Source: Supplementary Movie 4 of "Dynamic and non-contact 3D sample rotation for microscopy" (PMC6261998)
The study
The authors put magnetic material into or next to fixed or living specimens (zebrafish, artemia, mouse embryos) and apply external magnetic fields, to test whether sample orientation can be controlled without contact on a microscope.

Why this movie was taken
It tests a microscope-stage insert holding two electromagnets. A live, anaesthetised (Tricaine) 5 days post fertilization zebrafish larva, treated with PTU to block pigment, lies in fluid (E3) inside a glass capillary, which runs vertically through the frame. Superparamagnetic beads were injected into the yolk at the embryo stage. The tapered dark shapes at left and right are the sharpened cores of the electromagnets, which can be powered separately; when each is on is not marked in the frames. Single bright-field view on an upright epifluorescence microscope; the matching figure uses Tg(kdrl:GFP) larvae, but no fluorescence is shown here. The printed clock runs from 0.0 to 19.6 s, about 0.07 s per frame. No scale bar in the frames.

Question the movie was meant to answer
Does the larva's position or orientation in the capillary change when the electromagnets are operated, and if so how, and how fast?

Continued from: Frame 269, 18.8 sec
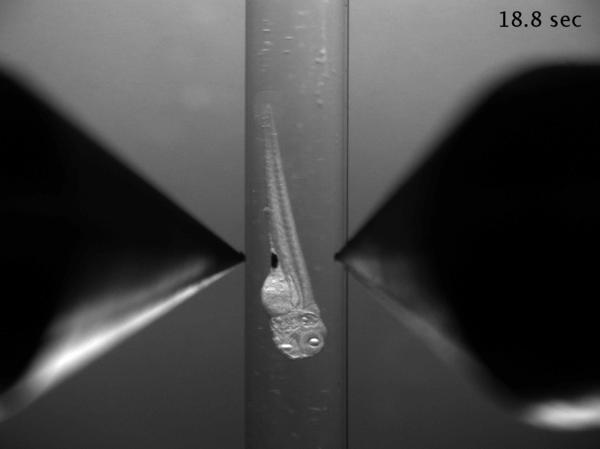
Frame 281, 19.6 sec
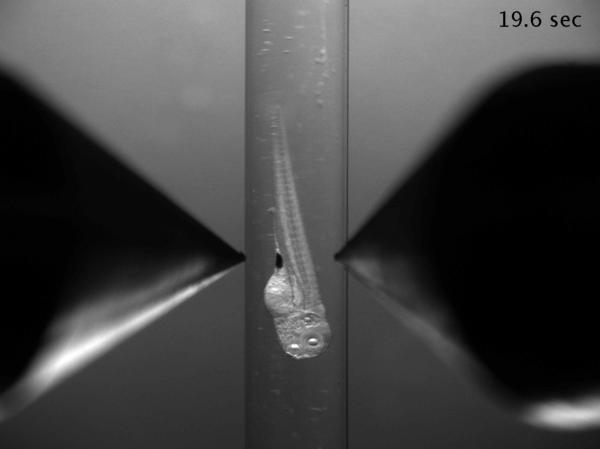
The larva finishes the movie still relaxing toward its starting pose, belly and beads facing the left core. The roll is slowing: the lenses close to about two-thirds of their 18.8 s separation, again almost entirely through the eye nearer that core moving inward, while the ear clears and the muscle blocks sharpen side-on. The two lenses remain apart, so the return to the initial profile is incomplete.

The bead clump keeps creeping away from the left core, by about a twentieth of the gap between the tips, and the tail tip moves about twice as far, straightening the lean slightly without a beat. The yolk also recedes from the left side, which makes its push against that wall a less convincing cause. Weaker left pull is now more plausible, with dense beads sinking perhaps aiding the last roll.

Overall, the belly switched sides and nearly switched back. Each reversal's fastest part took about 1.2–1.5 s, with slower settling afterward, consistent with passive magnetic steering, although current timing is unmarked.

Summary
The anaesthetised larva behaves as a nearly rigid, passive body steered by a compact bead clump lodged ventrally, behind the yolk. In a field gradient, such beads magnetise and are pulled. Because they lie off the body axis, the pull both rolls and tows the larva, while drag and probably glass contact oppose it.

The larva starts belly-left, in profile. It begins rolling at about 1.6 s, is nearly belly-on by 3.5 s, and is towed right from 4.1 s until it stops sharply near the right wall at about 4.6 s. It lies almost still until 5.9 s, pivots, shifts back left from about 6.7 to 7.3 s, then settles belly-right, almost complete by 8.6 s. It stays there until about 14.7 s, when it abruptly starts back. The main roll follows from 16.2 s: belly-on between 16.6 and 16.9 s, towed left until 17.3 s, then slow recovery toward the starting pose, incomplete at 19.6 s.

The beads led the main rolls toward each new pole, although at the first onset the trunk and tail drifted left more than they did. The tail never visibly beat, and the clump stayed in place in the tissue. This fits alternating right and left magnetic pull, although the pull itself is inferred.

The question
Yes, the larva's orientation and position both change, but the link to the electromagnets is only partly shown. Its belly switches from the left core (0.0 s) to the right (11.9 s) and nearly back (19.6 s), passing through ventral views (3.5 and 16.9 s). The beads shift sideways by about a third of the gap between the tips and then return past their starting place, while the larva stays at nearly the same level along the capillary. The fastest part of each reversal takes about 1.2–1.5 s, and settling takes several more.

Reversibility, bead-led motion (4.1–4.5 and 16.2–16.9 s), and starts from near rest within a frame or so (1.6, 5.9 and 14.7 s) make magnetic steering likely. A younger, bead-injected embryo in the same study's Movie 5 also turns its bead patch toward different poles. Unmarked current timing and no bead-free larva leave response delay and direct causation unproven. The two side-lying rests need not mean that a magnet is on, since gravity and the curved glass could hold the larva there.

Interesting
Both reversals bring the belly, not the back, toward the viewer. Lipid-rich yolk might make the belly buoyant, or the poles might sit slightly nearer the viewer than the larva and lift the beads. I am fairly sure of the route but unsure of the cause. Changing pole height, and watching bead-free larvae settle, would separate these.

The yolk remains bulky and I see no obvious inflated swim bladder, although larvae often have one by 5 days. Anaesthetised larvae with under-inflated bladders sink in E3 (PMC10281257), which would help this one rest on the glass. PTU can lower thyroid hormone (PMC3384602), and beads might slow yolk use, so development may be delayed; a larva kept from the surface might also simply lack air. My confidence is low in this single larva. Siblings with PTU alone, beads alone, both or neither could be compared for yolk area and swim bladder inflation.

The clump stays compact and in place through repeated tows, so yolk or surrounding tissue probably anchors it. I am fairly confident about retention over 20 s, but not about harmlessness. Histology, stronger or longer pulls, and later growth and survival would test anchorage and damage.

